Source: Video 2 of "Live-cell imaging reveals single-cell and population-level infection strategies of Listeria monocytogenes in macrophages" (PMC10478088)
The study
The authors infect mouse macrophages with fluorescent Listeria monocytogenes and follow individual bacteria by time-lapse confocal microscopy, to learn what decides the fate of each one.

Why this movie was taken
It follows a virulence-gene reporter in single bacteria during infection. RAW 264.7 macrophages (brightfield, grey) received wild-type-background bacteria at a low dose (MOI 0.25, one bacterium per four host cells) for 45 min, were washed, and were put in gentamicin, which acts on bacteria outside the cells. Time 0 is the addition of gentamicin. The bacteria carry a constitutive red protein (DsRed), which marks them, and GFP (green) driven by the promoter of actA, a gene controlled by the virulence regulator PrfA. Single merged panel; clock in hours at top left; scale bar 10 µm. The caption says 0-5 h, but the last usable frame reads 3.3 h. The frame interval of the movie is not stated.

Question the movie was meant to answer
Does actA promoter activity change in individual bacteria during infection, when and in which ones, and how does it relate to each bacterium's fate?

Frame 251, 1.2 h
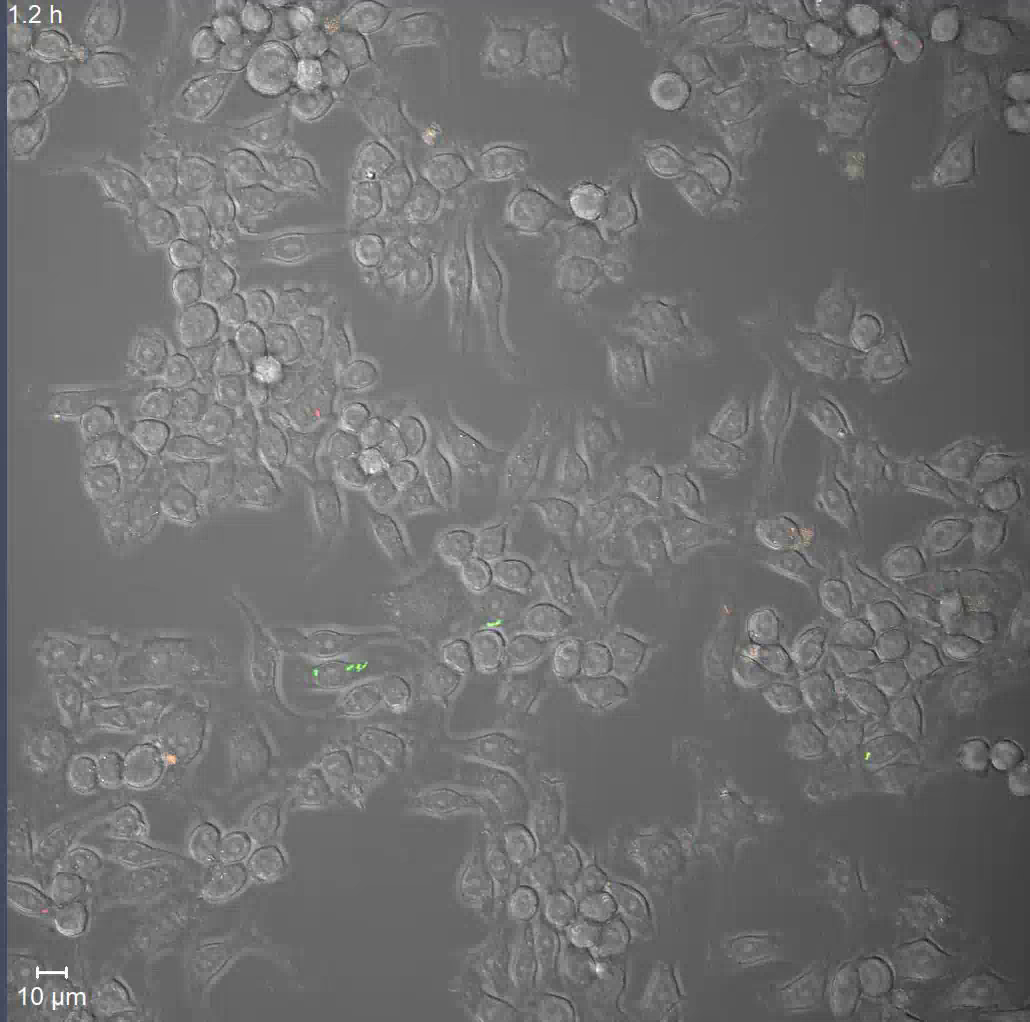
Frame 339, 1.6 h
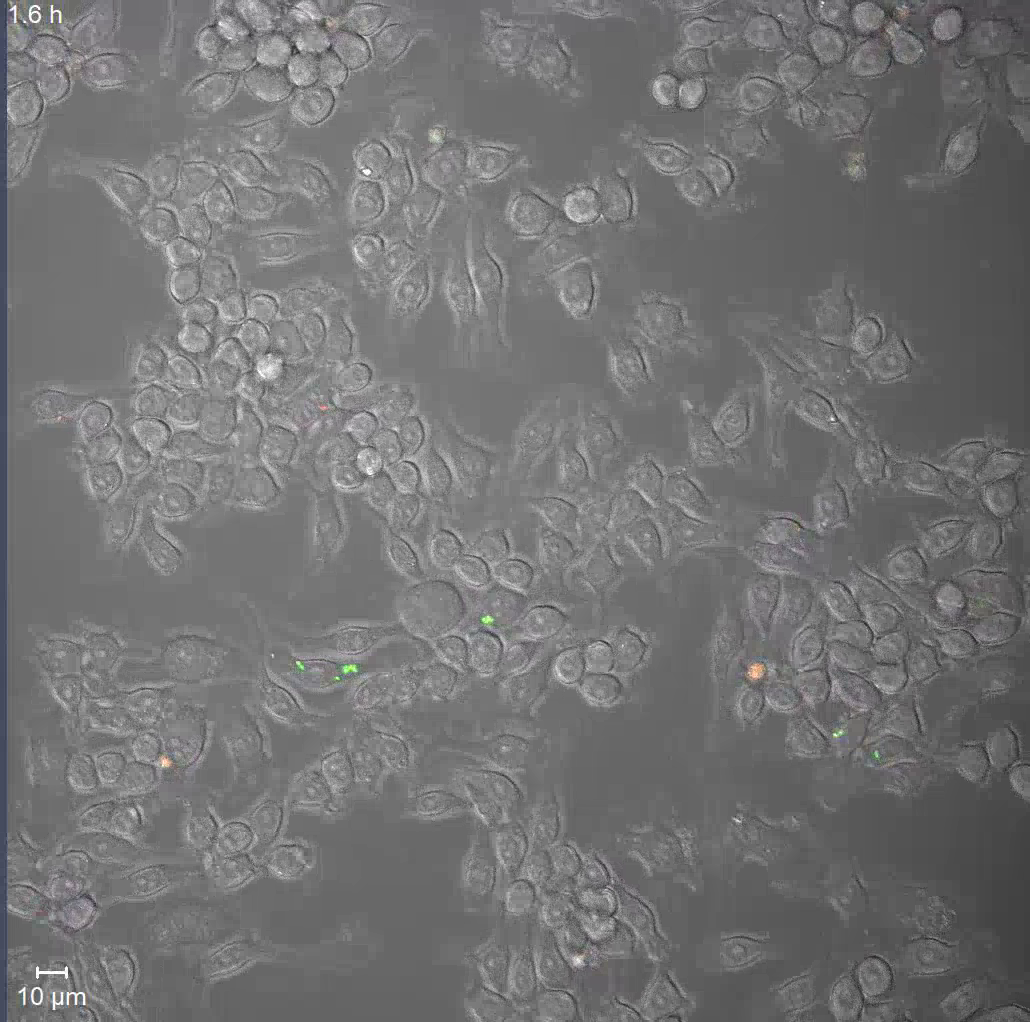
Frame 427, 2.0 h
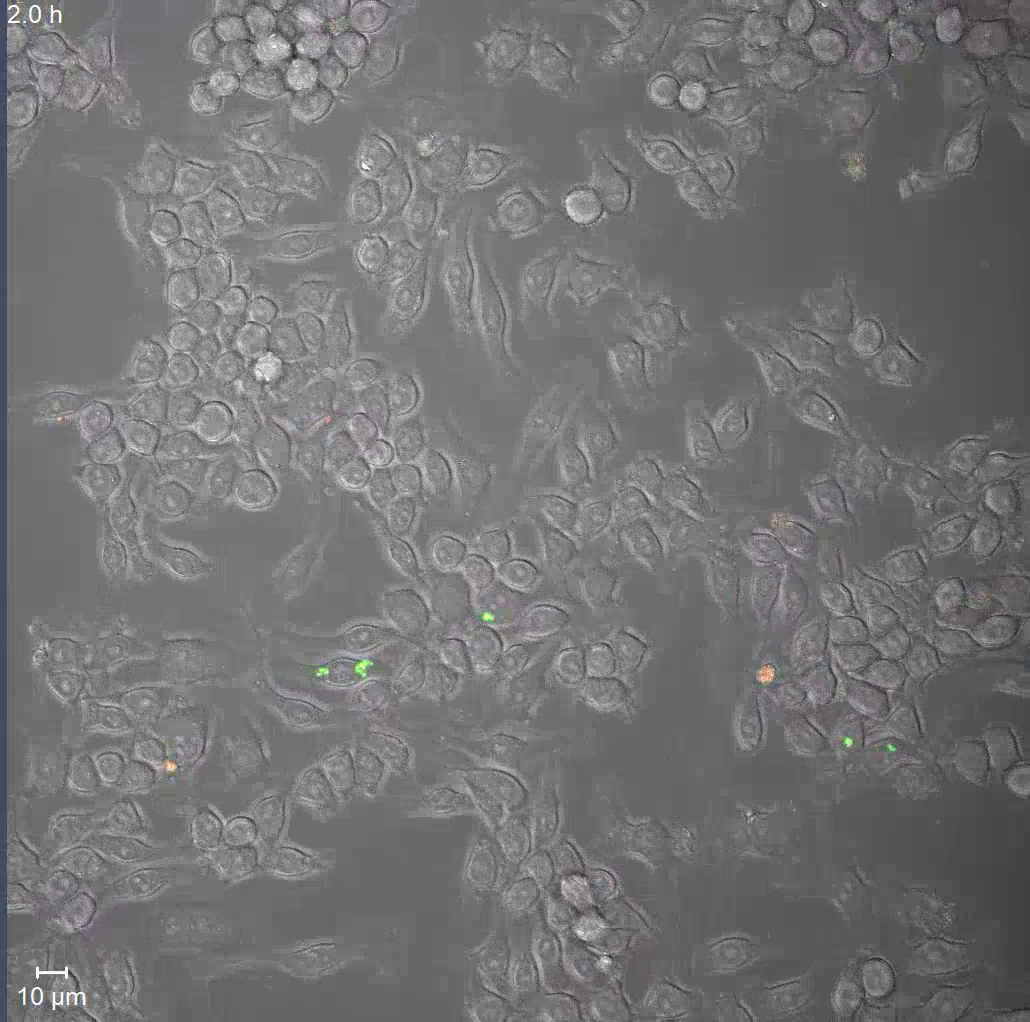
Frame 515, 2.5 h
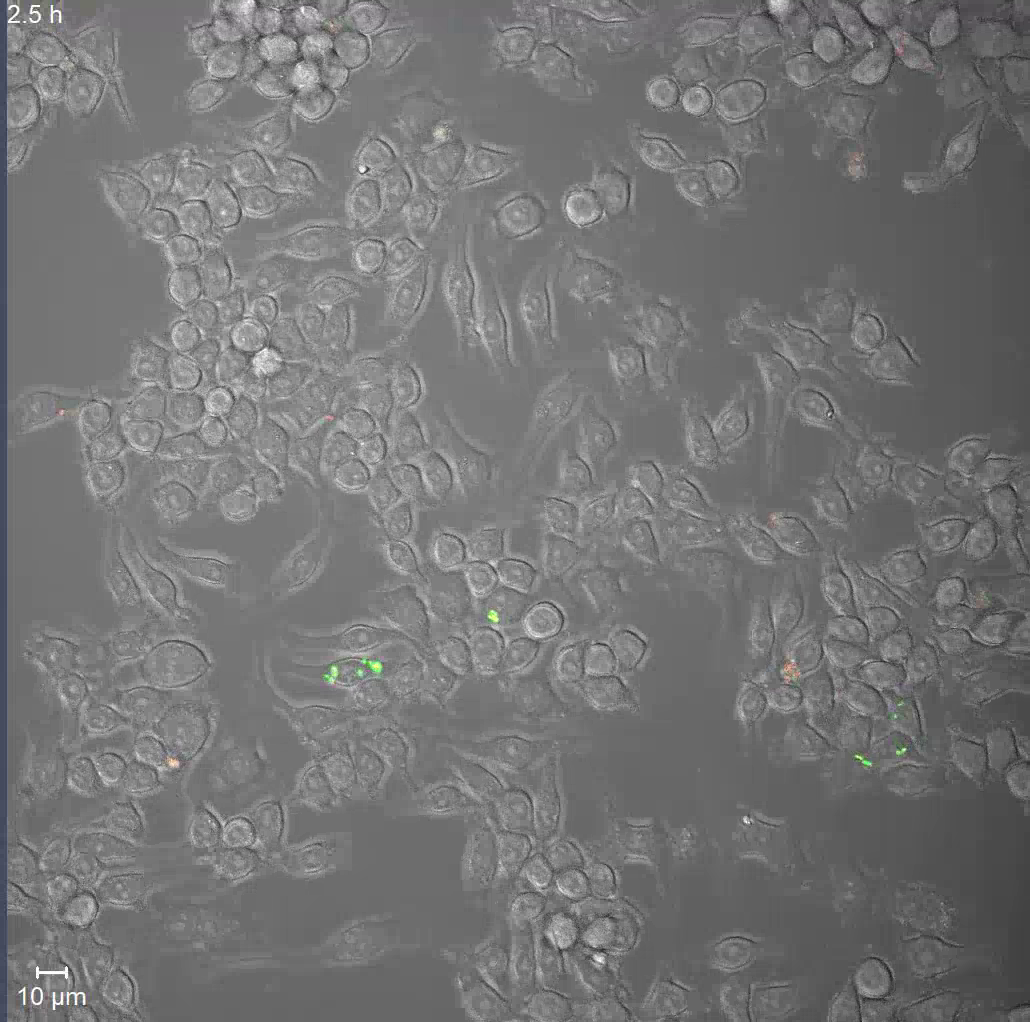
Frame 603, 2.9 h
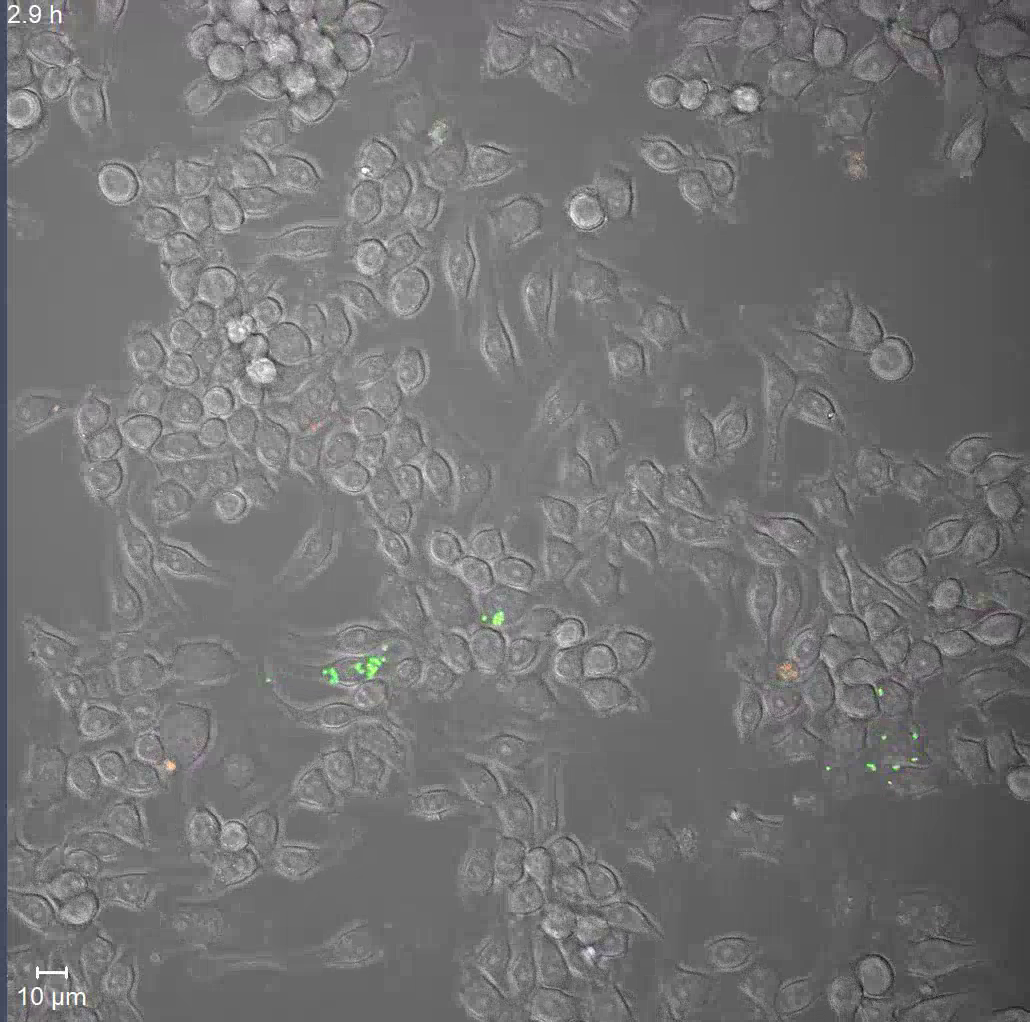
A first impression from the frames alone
Fast spread is followed by a pause of about 45 min, then scattering resumes. The contact sheets show the spread pair and the group left behind holding nearly the same separation from about 1.6 to 2.2 h, although both stay GFP-dominated; new spots and separate bacteria appear only from about 2.3-2.4 h. High actA reporter signal is therefore not sufficient for continuous movement. From other work, Listeria that spreads enters a double-membrane vacuole and must escape again. Inference: the spread pair may have paused inside such a vacuole with GFP carried over from before. However, the group left behind pauses and resumes at about the same time, which points instead to a shared cause, such as the time needed to divide and re-polarise ActA, or host actin state.

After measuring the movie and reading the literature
Listeria clusters sit still, then scatter again
In one infection focus, two Listeria that shot towards a neighbouring macrophage then stayed put for about an hour, while a sister left behind was quiet for almost as long, so the pause cannot be pinned on crossing a border.

What is untested comes first: the movie has no actin, ActA-protein or membrane marker, so it cannot say why the bacteria paused, and it holds one crossing event.

The pause itself is real. Two rods shoot one after the other towards a neighbouring macrophage in frames 309-321, at about 0.10-0.14 µm/s, and stop side by side; one rod stays behind. For about 50 min the two clusters stay 13-16 µm apart. Steps above 1.5 µm fall from 48% to 4%, then return to 39% and 47%. Shape change agrees. Small turns and crawling continue, so the picture is not frozen. Break-up at frames 497-499 precedes the codec refresh at 501.

Some details change. The left-behind 'group' was one rod that never joined the burst. It broke up after ~51 min, the pair after ~61 min. Another rod fades into view above during the quiet period.

Does the pause mean a second vacuole? Not by itself: the one non-crosser was quiet nearly as long. Two other foci, the centre one and a Phly focus in Video 3, stay compact for an hour or more. But this is not a general rule. A clear compact-then-scatter change is seen in 2 of 6 measured foci. The left focus made long moves in the same window, one Video 3 focus moved while small, one never scattered, and the centre focus grew little while compact.

ActA is known to become bipolar before division, with slower movement. Division-linked release is my preferred inference at about 40%, but ~51 min may span two divisions, and none was timed.

A vacuole may add to the pair's delay. HeLa measurements give about 47 or 73 min from protrusion to cytosol, bracketing 61 min. The pair restarted ~10 min later and its green area grew more slowly at all four thresholds, but the size of that effect ranges too widely to trust.

The display green rose during the pause, so bright reporter and little movement coexist. Stable GFP, saturation and compression mean current promoter activity is not measured.

The source paper's figure for this experiment, Fig 2, and the passages and other figures opened contain no motility pause. What is left as new beyond PMC12421892 is one macrophage example with a quiet sister: modest interest.

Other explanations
1. Protrusion/secondary vacuole adds to the pair's pause (about 40%, not exclusive). FOR: abrupt stop in the apparent neighbour; 61 min lies between HeLa means of ~47 and ~73 min from protrusion start to cytosol (PMC12421892); the pair restarts ~10 min later; it grows more slowly at 4 of 4 thresholds (area doubling 33-583 vs 15-45 min; integrated 30-85 vs 14-31 min). AGAINST: a non-crosser was equally quiet; the growth figures swing with threshold, saturation and rod overlap; crossing rests on one brightfield line; no marker; one event.
2. Shared host-actin or field-wide cause (about 10%). FOR: overlapping quiet windows. AGAINST: restarts ~10 min apart; the left focus made long moves meanwhile.
3. ActA-mediated adhesion holds clumps (about 15% as contributor). FOR: ActA promotes aggregation (PMC3561219, abstract). AGAINST: a single rod also stays put.
4. Codec freezing (under 5%). FOR: blocky chroma, refresh at 501. AGAINST: rods turn throughout; break-up precedes 501; scattering goes on for 200 frames.
5. Movement hidden along z (about 10%). FOR: third rod fades into view. AGAINST: both clusters remain visible in the frames viewed.

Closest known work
Nearest: PMC12421892 (opened, passages): HeLa, protrusion start to cytosolic escape ~73 or ~47 min, then division and new spread. Same: delay of this size after crossing. Differs: epithelial cells, membrane markers, many events. Left as new: one macrophage example with a non-crossing sister that was also quiet.
PMC2699634 (opened, passages): ActA polarity through growth and division, and speed. Differs: no macrophage foci or pause lengths.
PMC6363384 (opened, passages): after vacuole escape the tail is rebuilt and movement restarts; rare pioneers in MDCK. Differs: no pause length in the passages read.
Abstracts only: PMC3561219 (ActA aggregation), PMC5708623 (loss of ActA and vacuoles over days), PMC7580998 (half leave entry vacuoles in 13 min, 12% stay over an hour).

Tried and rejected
Wrong boxes for left and centre foci redone; one run returned nothing. Green haze did not show where the third rod came from. Growth at four thresholds: direction constant, size not, so not used as proof. Strictly simultaneous restart rejected. My earlier statement that compact growth with bursts is usual here is withdrawn: clear in 2 of 6 foci. No macrophage pause lengths found in the searches. Tests that cannot be run on these data: vacuole or actin marker, division times in clumps, host-motion correction was not done.

